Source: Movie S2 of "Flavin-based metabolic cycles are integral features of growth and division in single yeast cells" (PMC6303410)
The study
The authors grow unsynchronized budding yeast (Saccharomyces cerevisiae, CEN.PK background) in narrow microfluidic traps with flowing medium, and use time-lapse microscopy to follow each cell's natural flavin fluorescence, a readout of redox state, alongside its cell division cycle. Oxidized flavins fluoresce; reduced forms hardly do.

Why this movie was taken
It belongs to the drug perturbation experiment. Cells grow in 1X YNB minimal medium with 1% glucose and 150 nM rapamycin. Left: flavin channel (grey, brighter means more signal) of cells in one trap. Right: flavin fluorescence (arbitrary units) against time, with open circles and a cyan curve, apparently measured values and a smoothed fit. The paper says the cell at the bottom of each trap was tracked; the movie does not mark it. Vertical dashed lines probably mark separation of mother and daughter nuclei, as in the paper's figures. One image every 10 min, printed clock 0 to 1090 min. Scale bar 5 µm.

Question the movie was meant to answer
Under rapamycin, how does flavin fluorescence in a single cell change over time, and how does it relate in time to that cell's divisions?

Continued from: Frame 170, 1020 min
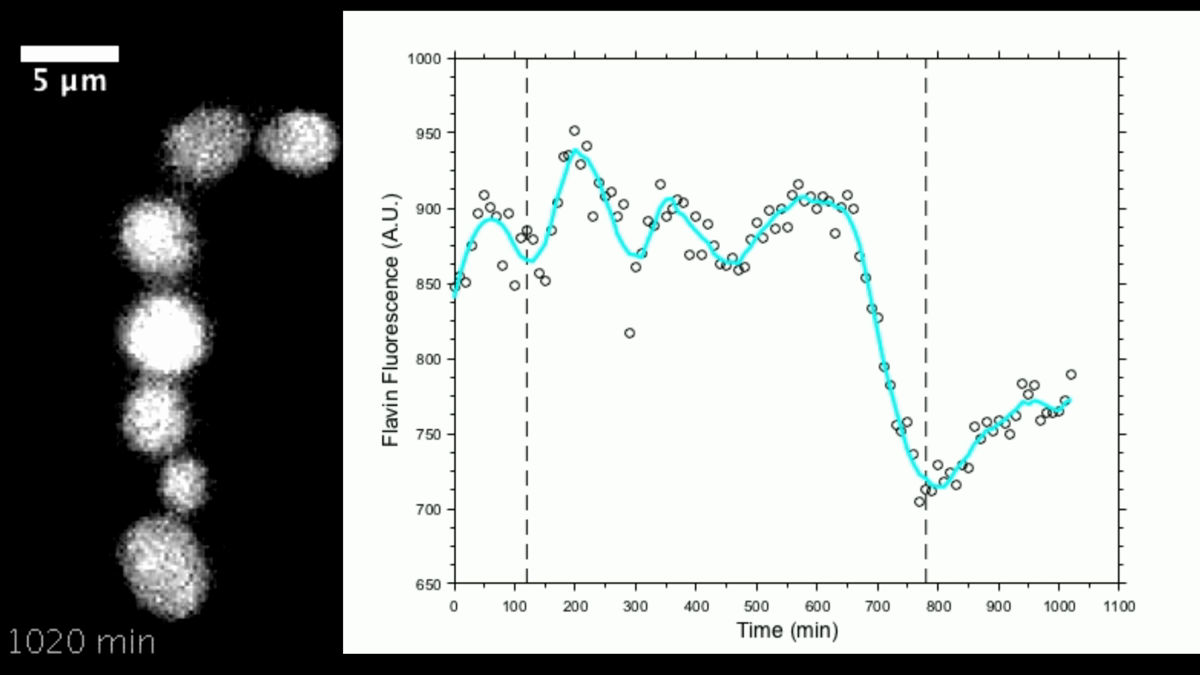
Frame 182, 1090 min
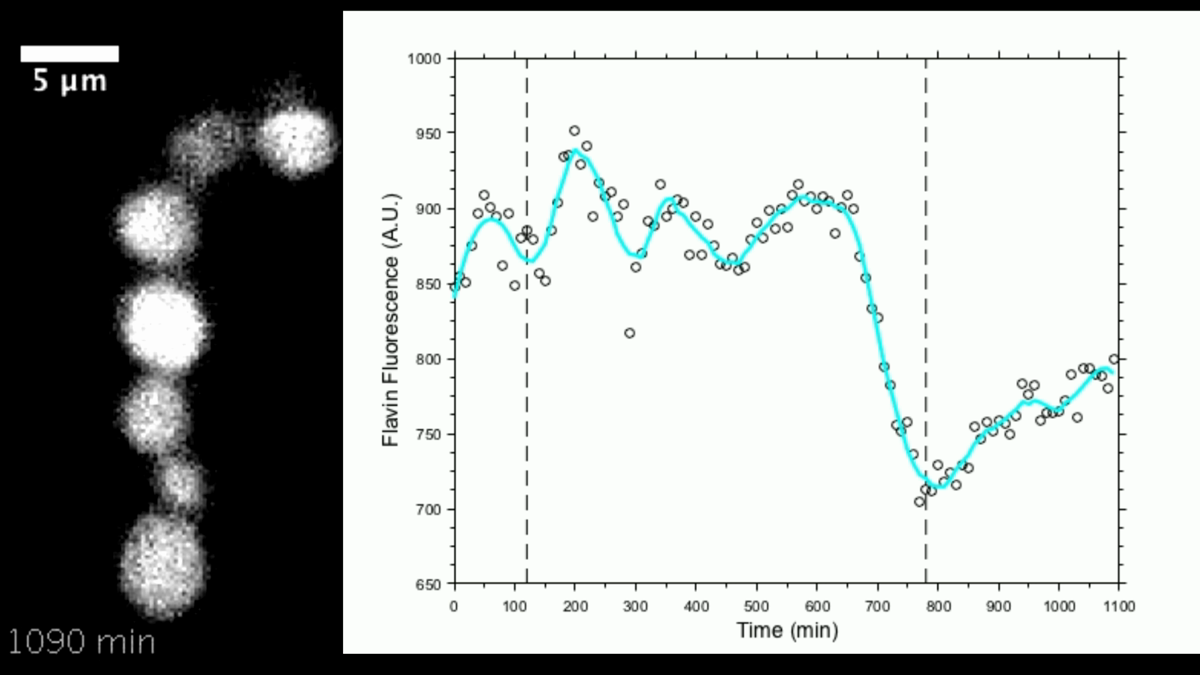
The tracked cell continues its slow return toward oxidized flavin, so oxidases probably still remove electrons slightly faster than NADH supplies them, unless flavoprotein is also being replenished. Its reading falls to about 761 units at 1030 min, then holds at 780-794 and ends near 800. That return makes the 1030 min drop look like scatter and the 1020 min rise more credible, despite the tilt. A little under half of the plunge is regained, still some 65 units below the earlier troughs. The mother holds its enlarged size, but no bud is clear and no third division is marked 310 min after the second.

Over the record, the cell made four oxidized peaks before the plunge but only two marked divisions, 660 min apart, both near fitted troughs. This supports redox cycling that can run without division under rapamycin, though one cell cannot establish coupling.

The broad cell near the mouth fades and its outline shrinks while its neighbour brightens, so it is probably leaving focus.

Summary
Yeast flavins fluoresce when oxidized and dim when reduced, so the signal follows the balance between electron supply (probably largely from NADH) and removal, as well as the amount of flavoprotein. Under rapamycin, which curbs growth through TORC1, the bottom cell's fitted signal peaked near 60, 200, 355 and 580 min, with troughs near 125, 305 and 460 min. A small body, probably its bud, appeared near 60 min, and nuclear separation was marked at 120 min. The cell then stayed without a clear bud for over 500 min while its flavin signal kept cycling. It enlarged by about a fifth between 420 and 600 min, although the column advanced little.

A faint body, probably its second bud, appeared at about 660 min, just as the oxidized plateau ended, and a faint strand joined it to the cell. From 650 to 770 min the signal plunged from about 909 to 705 units as the bud grew. A second nuclear separation was marked at 780 min. The signal then recovered slowly to about 800 units by 1090 min. Neighbours mostly stayed bright during the plunge, which argues against a lamp change.

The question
The movie answers this partly. Flavin fluorescence rises and falls in slow swings of about 140 to 230 min, followed by one deep fall and an incomplete recovery. Three oxidized peaks, near 200, 355 and 580 min, lie between divisions 660 min apart, so flavin cycles can occur without a division in each, as reported for yeast that do not pass through the cell cycle (PMC9970877). The curves at 530 and 730 min show this best. Both buds appeared near an oxidized peak and both divisions fell near fitted troughs. Two repeatedly dividing cells in the study's other movies also mostly divide near troughs, and a third cycles with no marked division, so this cell seems to combine both patterns. Coupling is still not proved: only two divisions are seen here, some swings barely exceed scatter, the smoothed fit uses later points, and the medium of the other movies is not stated, so they are not a sure drug-free comparison.

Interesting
1. The second budding came with a loss of about 200 units, and over 300 min later the signal was still below earlier troughs. A large fall before division is not unusual, since other cells in the study fall by up to about 170 units; the slow recovery is. It could mean a long reduced phase, passage of flavoprotein or mitochondria into the bud, or loss of flavoprotein. The fall is secure, its cause is not. Imaging NAD(P)H and a tagged mitochondrial flavoprotein together, with an uncoupler to oxidize flavins fully, would separate these.

2. Peak intervals lengthened from about 140 and 155 to 225 min, so falling TORC1 activity may slow the metabolic rhythm. Confidence is low: one cell, a broad last peak, and another cell in the study whose intervals also lengthened, from about 150 to 240 min, while it divided each cycle. Many cells at several rapamycin doses, with and without drug, would test it.

3. From first sight of the bud to nuclear separation took about 60 min in the first cycle and 120 min in the second. Rapamycin is known to delay entry into mitosis as well as G1 (PMC2375053). Confidence is low, with two cycles and faint buds; a bud-neck marker with a spindle marker would test it.

4. The presumed first daughter barely enlarged and showed no clear bud by the end, although its mother rebudded. Daughters normally spend longer in G1 (PMC2756959), and curbed growth may extend this. Confidence is moderate, since parentage was inferred. A Whi5 reporter and a bud-neck marker would test G1 arrest and lineage.

